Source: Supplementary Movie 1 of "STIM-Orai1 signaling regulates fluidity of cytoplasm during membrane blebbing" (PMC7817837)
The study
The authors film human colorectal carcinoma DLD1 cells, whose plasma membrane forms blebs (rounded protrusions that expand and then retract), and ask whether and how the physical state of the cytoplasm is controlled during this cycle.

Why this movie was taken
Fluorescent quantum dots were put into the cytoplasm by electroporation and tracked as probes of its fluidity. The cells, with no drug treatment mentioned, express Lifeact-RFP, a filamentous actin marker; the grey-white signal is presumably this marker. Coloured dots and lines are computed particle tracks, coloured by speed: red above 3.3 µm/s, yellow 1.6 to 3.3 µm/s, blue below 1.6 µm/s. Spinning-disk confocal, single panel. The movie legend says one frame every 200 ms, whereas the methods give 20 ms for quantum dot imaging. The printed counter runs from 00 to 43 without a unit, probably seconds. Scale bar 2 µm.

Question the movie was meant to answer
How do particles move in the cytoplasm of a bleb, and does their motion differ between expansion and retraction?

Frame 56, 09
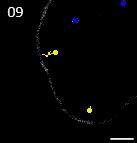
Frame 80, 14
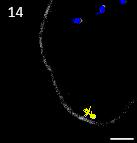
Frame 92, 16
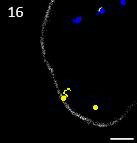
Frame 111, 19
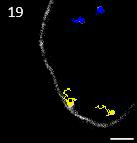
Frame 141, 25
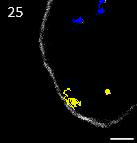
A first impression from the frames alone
The cytoplasm may slow first near the bleb base and last beside the distal cortex. Seen: from about frame 56 the particles in the upper interior, toward the bleb base, are all slow-class. Over the same period those beside the side wall, bottom and lower cortex are still intermediate-class. The first distal slow-class tracks appear near frame 159, deeper inside, and near frame 173, beside the lower cortex. Established: blebs in other cells are first filled by fluid cytosol, and organelles and filaments enter later. Inference: a restrictive material such as ER, an actin mesh or gelled cytoplasm may advance from the base and leave a fluid cap at the tip. Stiffening by the new cortex alone predicts the opposite order, with slowing first beside the cortex. Tracks are few, and the base particles may be larger or bound.

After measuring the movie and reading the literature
Particles move unevenly in a retracting bleb
In one cell bleb, three tracked particles in the upper interior and neck barely moved while five others, four of them beside the re-forming wall, stayed mobile, but the difference did not clearly follow distance from the base and was not seen to spread.

The decisive tests are missing: many aligned blebs, particle size, and ER imaged with the dots. This is one bleb with about ten usable tracks.

A bleb is a pressure-driven bulge that fills with cytoplasm, rebuilds an actin cortex and is pulled back. The authors used quantum dots to show that its cytoplasm is more fluid in expansion than in retraction. The first reader proposed that slowing starts at the base and reaches the distal cortex last.

The regional contrast is there. I recovered dot positions with a fit that reproduced synthetic tracks. Between frames 50 and 173, 3 of 3 upper tracks hardly move (mean squared displacement over six frames 1.4-6.7 px^2), while 5 of 5 assessed yellow tracks along the wall, bottom and lower interior are mobile (21-52). The first lower slow-class track starts at frame 159.

The base-to-tip reading is not supported. The neck lies along the right side, not the top, and mobile tracks occur as near it as slow ones. Mobility correlates weakly with base distance (rho 0.43, p 0.24; up to 0.65, p 0.06, with other neck lines, so not excluded) and inversely with visible-cortex distance (-0.78, p 0.014, n=9, uncorrected). Within 0.6 um of cortex 4 of 5 tracks stay mobile and the fifth becomes still; beyond 2 um 4 of 5 are slow and one is the most mobile of all.

A spreading change is not shown. An interior track was restricted at frames 5-20, during expansion. The longest cortex-side track, frames 82-167, does not slow steadily while cortical actin brightens. Going the other way, the frame 47 side-wall track halves its displacement, and an upper yellow track drops from 28.7 to 10.1. Colour is not a clean arrival time: some later blue tracks move nearly as much as yellow ones.

The likeliest cause, inferred, is static heterogeneity of a few probes, some in the neck. Brightness gives only weak support: 2 of 3 slow upper dots spill signal past their markers, but the third mostly does not, and late bright dots have mixed mobility. Fast and slow quantum dots are known in other cells.

An ER-filled interior with a fluid rim is a rival. In Movie 5 ER enters early and later withdraws from the membrane, which argues against a late ER front but does not test the dots.

Fig. 1 pools particles by phase. A reviewer raised sieving at the base and later organelle entry. What is left as new is the position of slow and mobile tracks in this one bleb.

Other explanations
1. ER-filled interior with a fluid, ER-poor layer under the membrane, about 20%. For: rho -0.78 with visible-cortex distance, n=9; ER fills the interior and later leaves a rim in Movie 5. Against: 1 of 5 tracks beyond 2 um is highly mobile (MSD6 51.8); the f173 track becomes still beside the cortex; ER and dots not imaged together.
2. Restrictive front advancing from the base, about 8%. For: upper blue tracks precede lower blue ones by about 18 s (f51-57 to f159); correlation with base distance is positive (0.43 to 0.65). Against: mobile tracks at similar base distance, an interior track restricted at f5-20, no steady slowing of the longest track; ER enters early and withdraws later.
3. Slowing that begins at the new cortex, about 5%. For: f173 ends nearly still; side-wall f47-71 MSD3 halves. Against: 4 of 5 cortex-side tracks stay mobile while cortical actin rises.
4. Track selection, colour classes and focus create most of the pattern, about 17%. For: colours overlap in measured displacement; the movie's 200 ms disagrees with 20 ms in Methods; no raw untracked dots can be followed. Against: the upper/lower contrast holds in displacements independent of colour.

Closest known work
Nearest opened: PMC7817837 (source): same movie, dots slower in retraction, not mapped within the bleb in what I read. Left as new: only the position of slow and mobile tracks in this one bleb.
PMC13083957 (same group, passages opened): dots mobile in expanding blebs and slower in retraction as the actin mesh returns; no base-to-tip order in the passages returned.
PMC5364406 (passages opened): unmodified quantum dots show fast and slow populations (10.1 and 0.06 um^2/s), slow ones suggested to be trapped in cortical actin. Same probe and heterogeneity, not blebs; here 4 of 5 cortex-side tracks are mobile.
PMC5940692 (search result only): combines diffusion with brightness to separate quantum-dot states; not blebs.
PMC3989058 (bleb review; searched for organelle and cytosol terms, no match).

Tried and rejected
Simple detection and linking confused dense trails with dots; replaced by the trail-aware fit, checked on synthetic tracks. Five neck lines tried: base-distance p 0.06-0.24, never below 0.05. Grey excess around yellow dots not used because colour edges read pale; near the wall it is contaminated by cortex, so f173 (92%) is not interpreted. Whether the f13-43 yellow and f51 blue upper tracks are one particle was examined and could not be shown (8-frame gap, about 8 px). Red tracks were not fitted because their trails overlap. ER profile follows one fixed line in one bleb. The ER-with-dots, particle-size and pooled-bleb tests cannot be run with these files.

